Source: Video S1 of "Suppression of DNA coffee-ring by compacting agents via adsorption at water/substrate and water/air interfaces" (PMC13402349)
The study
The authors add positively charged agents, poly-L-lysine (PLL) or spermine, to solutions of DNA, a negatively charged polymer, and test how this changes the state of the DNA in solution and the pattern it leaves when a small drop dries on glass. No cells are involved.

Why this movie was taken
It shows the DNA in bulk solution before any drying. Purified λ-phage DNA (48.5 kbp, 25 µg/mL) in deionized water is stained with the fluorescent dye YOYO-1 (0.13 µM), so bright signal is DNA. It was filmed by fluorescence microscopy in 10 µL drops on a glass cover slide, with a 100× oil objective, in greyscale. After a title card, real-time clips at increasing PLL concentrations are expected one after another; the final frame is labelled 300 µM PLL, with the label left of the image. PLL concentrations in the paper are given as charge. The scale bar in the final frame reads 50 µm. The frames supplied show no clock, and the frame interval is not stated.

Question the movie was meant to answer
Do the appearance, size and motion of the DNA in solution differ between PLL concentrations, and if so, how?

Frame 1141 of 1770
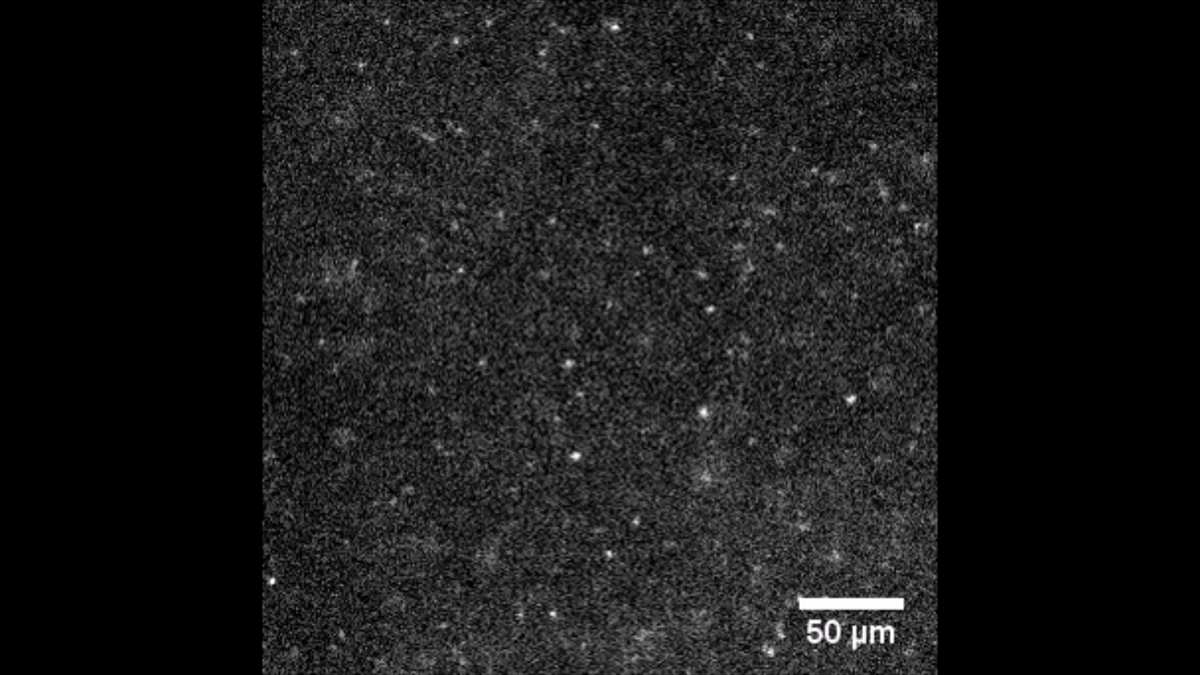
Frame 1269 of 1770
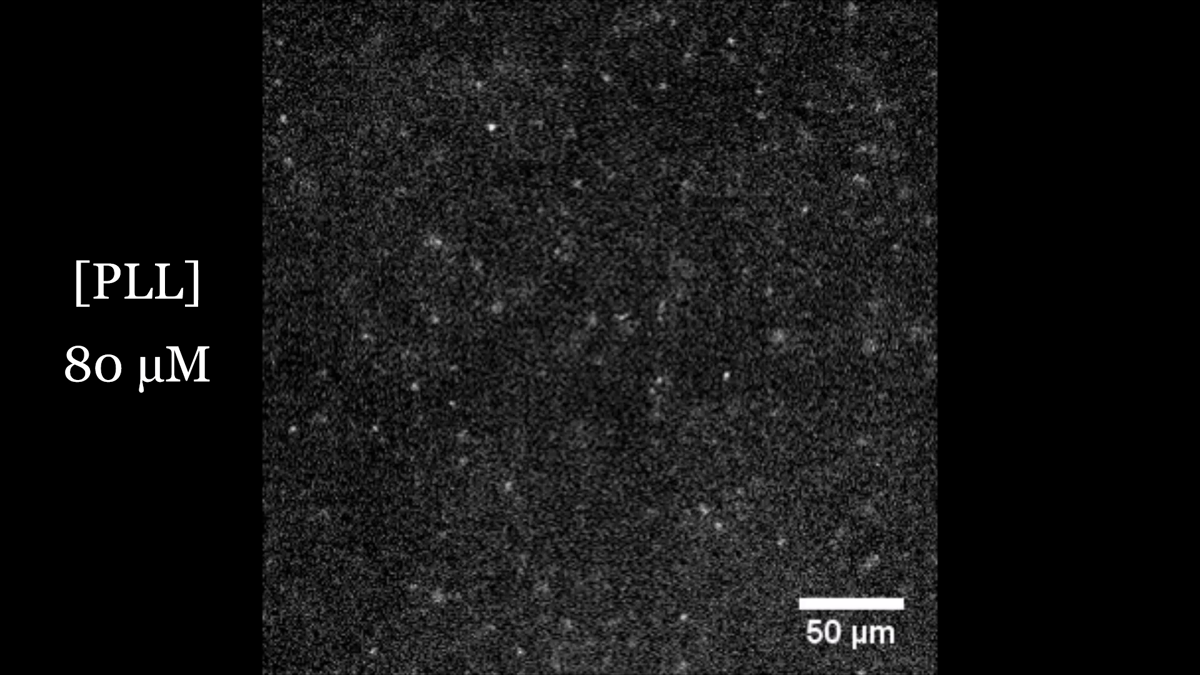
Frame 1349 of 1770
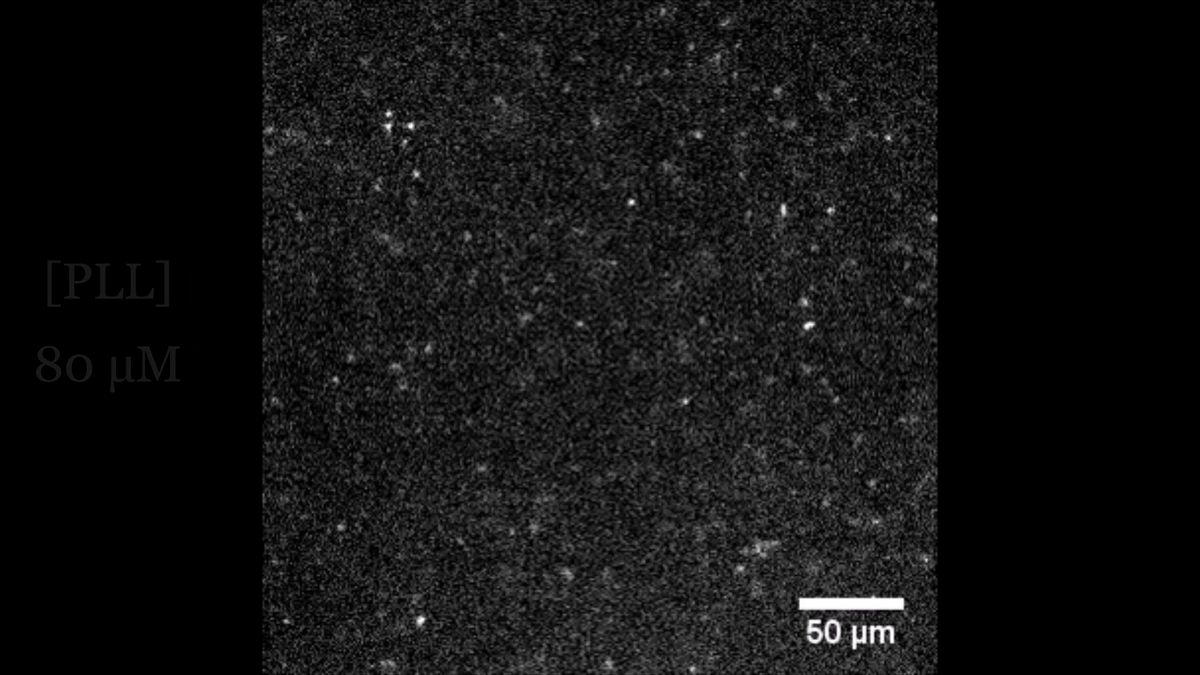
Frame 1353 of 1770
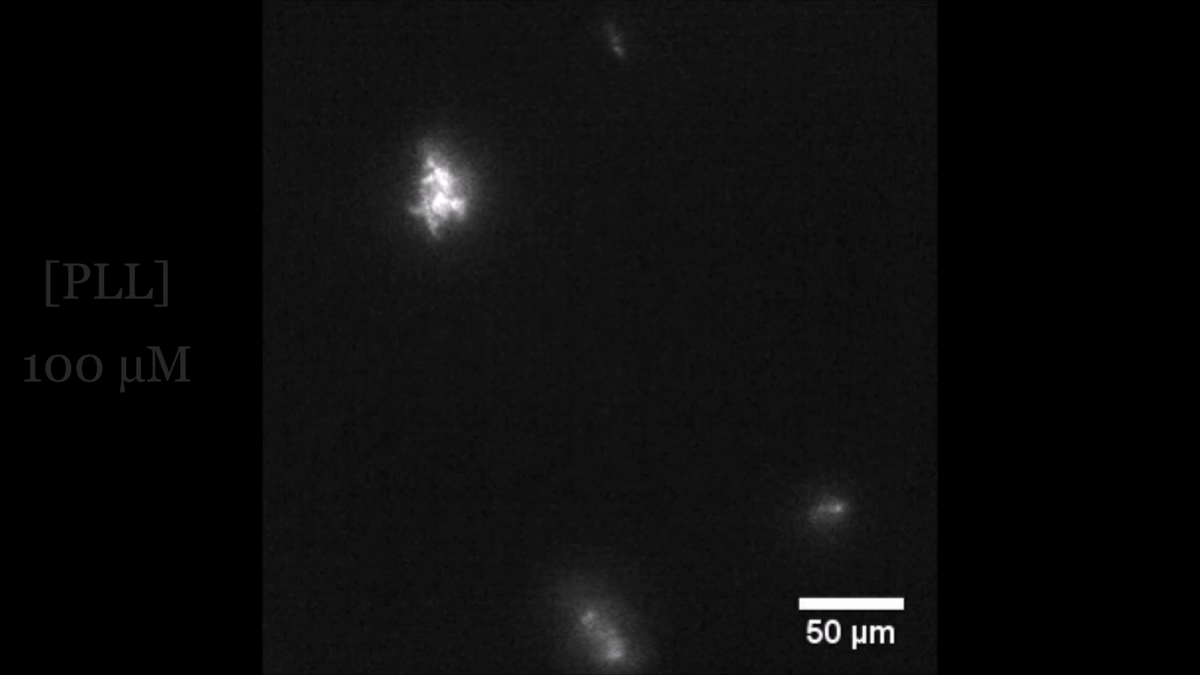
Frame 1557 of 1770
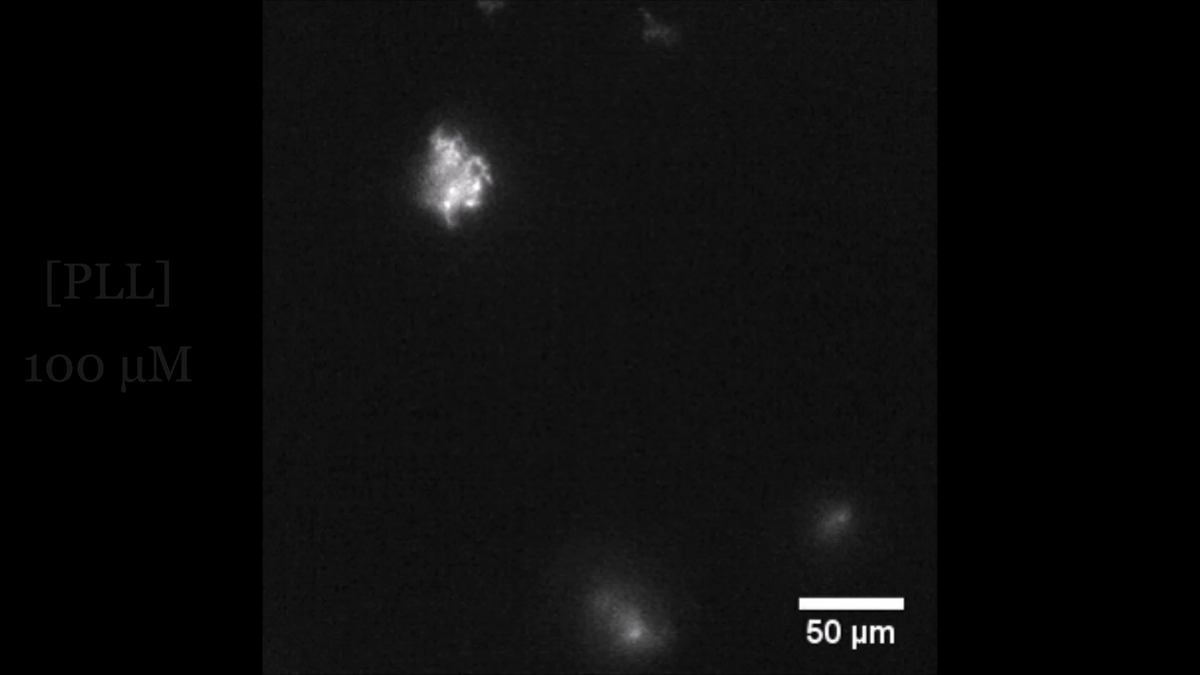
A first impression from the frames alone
Small separate particles at nominal charge balance give way to huge aggregates only just above it. At 80 µM (about 1.05 times the estimated 76 µM phosphate), some seventy small mobile particles fill each view with no clumps. At 100 µM (about 1.3 times) the field holds only large ragged aggregates and almost no small particles. No intermediate cluster sizes appear in either clip. Colloid theory places the fastest aggregation at charge neutrality, so seeing dispersed particles there is unexpected. The true balance point may lie nearer 100 µM if some PLL is lost to glass or tubes or not all of its charge is available. Alternatively, 80 µM was filmed before slow clumping, or residual negative charge on incompletely neutralized complexes keeps them apart.

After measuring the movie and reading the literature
DNA specks become large clumps above charge balance
When just enough positive polymer is added to cancel the charge of the DNA, the DNA forms small separate specks, and at the next dose tested (25% more) a few large clumps; the movie shows this clearly, but the paper already reports, plots and explains it.

What could not be tested comes first: the movie holds one field per dose, nothing between 80 and 100 µM, and no charge measurement. It can show the switch, not its cause or true sharpness.

DNA carries one negative charge per phosphate, about 76 µM here. Adding a polycation folds the chains into dense globules; once their charge is cancelled, globules can stick together.

The switch is real. Specks fill 2 of 2 clips at a nominal charge ratio of 1.05 (PLL 80 µM, 37 per frame; spermine 20 µM, 47). In 5 of 5 clips at 1.3 or above a few large bodies remain with 0 to 3 specks per frame. The PLL 100 µM clip is shown at about a tenth of the contrast, so I added scaled specks to it: 129 of 130 were found, while the real frames held 0.1. In two spermine clips recovery was only 88 and 82 of 130, so absence there is less firm. Unknown camera gain remains a caveat.

Two parts need trimming. Bodies at PLL 100 µM differ about 46-fold in fluorescence, and the drying movies at that dose show thousands of dots of many brightnesses; the spermine clumps, however, differ only 2- to 5-fold. The printed scale bar is probably four times too large, judged from lens and camera, the 31.3 µm inset in Fig. 1A and speck motion (inference).

The likeliest cause is that globules at 1.05 keep a little charge and lose it at the next dose. Spermine, a small molecule, also stays dispersed at nominal balance, which argues against loss of polylysine to surfaces as the sole cause. Published oligolysine-plasmid particles change sign between 0.75 and 1.5 for short chains, but 32-lysine chains are already positive at 0.75 and none clump. Clumps also fail to redisperse at high PLL. Slow clumping remains open: counts are steady for seconds, dried 80 µM drops show clumps on hydrophobic glass, yet look smooth on the other two surfaces. A nominal 5% excess is hard to distinguish from balance anyway (inference).

None of this is new. The paper states full compaction at 80 µM and strong aggregation at 100 µM and above, plots both against charge ratio, reports the spermine parallel and blames neutralisation. Maximum aggregation near balance is general knowledge. Whether the specks are single molecules stays open: far fewer are seen than the DNA concentration implies, but that also holds without polylysine, so dye visibility is the simpler reason.

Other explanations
1. Timing: 80 µM filmed before slow clumping. 0.25. For: after 30 min equilibration dried 80 µM drops on hydrophobic glass show ring plus clumps, and spermine at 80 µM charge looks like the aggregated patterns. Against: flat counts, though over only a few seconds; on hydrophilic and PDADMAC-coated glass the 80 µM PLL drop still looks smooth and unlike 100 µM. Mixing-to-filming delay is not stated, so it is untested.
2. PLL lost to glass or tubes as sole cause. 0.1. For: plausible for a polycation (inference). Against: spermine, a small molecule, also stays dispersed at nominal 1.05. No free-PLL assay.
3. Concentration error of a few percent, so nominal 1.05 is really below 1. Not exclusive; a likely part of the main reading (inference).
4. Display contrast hides specks. Under 0.05 for PLL (129/130 and 127/130 recovered); less firmly excluded for spermine 30 and 60 (88/130, 82/130).
5. Single-field sampling. It cannot explain 5 of 5 clumped clips, but can explain the apparent gap in sizes.

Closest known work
Nearest: PMC13402349 (source, opened): same observation, plot and charge-ratio argument. What is left as new is only the checks here: specks are truly absent at PLL 100, sizes there are mixed, and the scale bar is probably wrong.
PMC4991294 (opened, passages): oligolysines with plasmid DNA; zeta changes sign between N/P 0.75 and 1.5 for K8-K24, already positive at 0.75 for K32; particles stay about 50-160 nm with no runaway clumping.
PMC4029954 (opened, passages): polycations and magnetic nanoparticles; strong aggregation at charge balance, long-lived stable clusters on either side. Same rule; differs in not using DNA, and in being stable on the excess side.
PMC13191486 (opened, passages): polylysine with double-stranded DNA; turbidity peaks near equal charge and only precipitates form without salt. About 2 mM polymer in buffer, no single-particle imaging.
PMC12292543 (opened, passages): simulations of polycation charge density; no test of this threshold.
PMC3915499 (search abstract only, not opened): λ DNA with surfactants; 60-110 nm particles at low dose, larger aggregates at high dose.

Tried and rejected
Contrast artefact: rejected for PLL by rescaling and injection; weaker for spermine 30 and 60 (88/130, 82/130). Duplicated frames: fine-noise correlation between kept frames only 0.04-0.14 in three clips. Clumping during the 80 µM clip: counts flat. Whole-frame spot counts at 100 and 300 µM (24-28) discarded as structure inside and ringing around clumps (31-41 false peaks); masked counts replace them. An earlier unmasked box at 300 µM gave 4.6 spots per frame (0.15 false), against my reading; with clumps masked it is 0.0. Tiny background-subtracted patches at 100 and 300 µM are near noise or in halos. My earlier 75-fold size range used a body cut by the frame edge; about 46-fold is now used. Absolute D assumes 30 frames/s. Searches found no paper mapping 70-110 µM in fine steps.

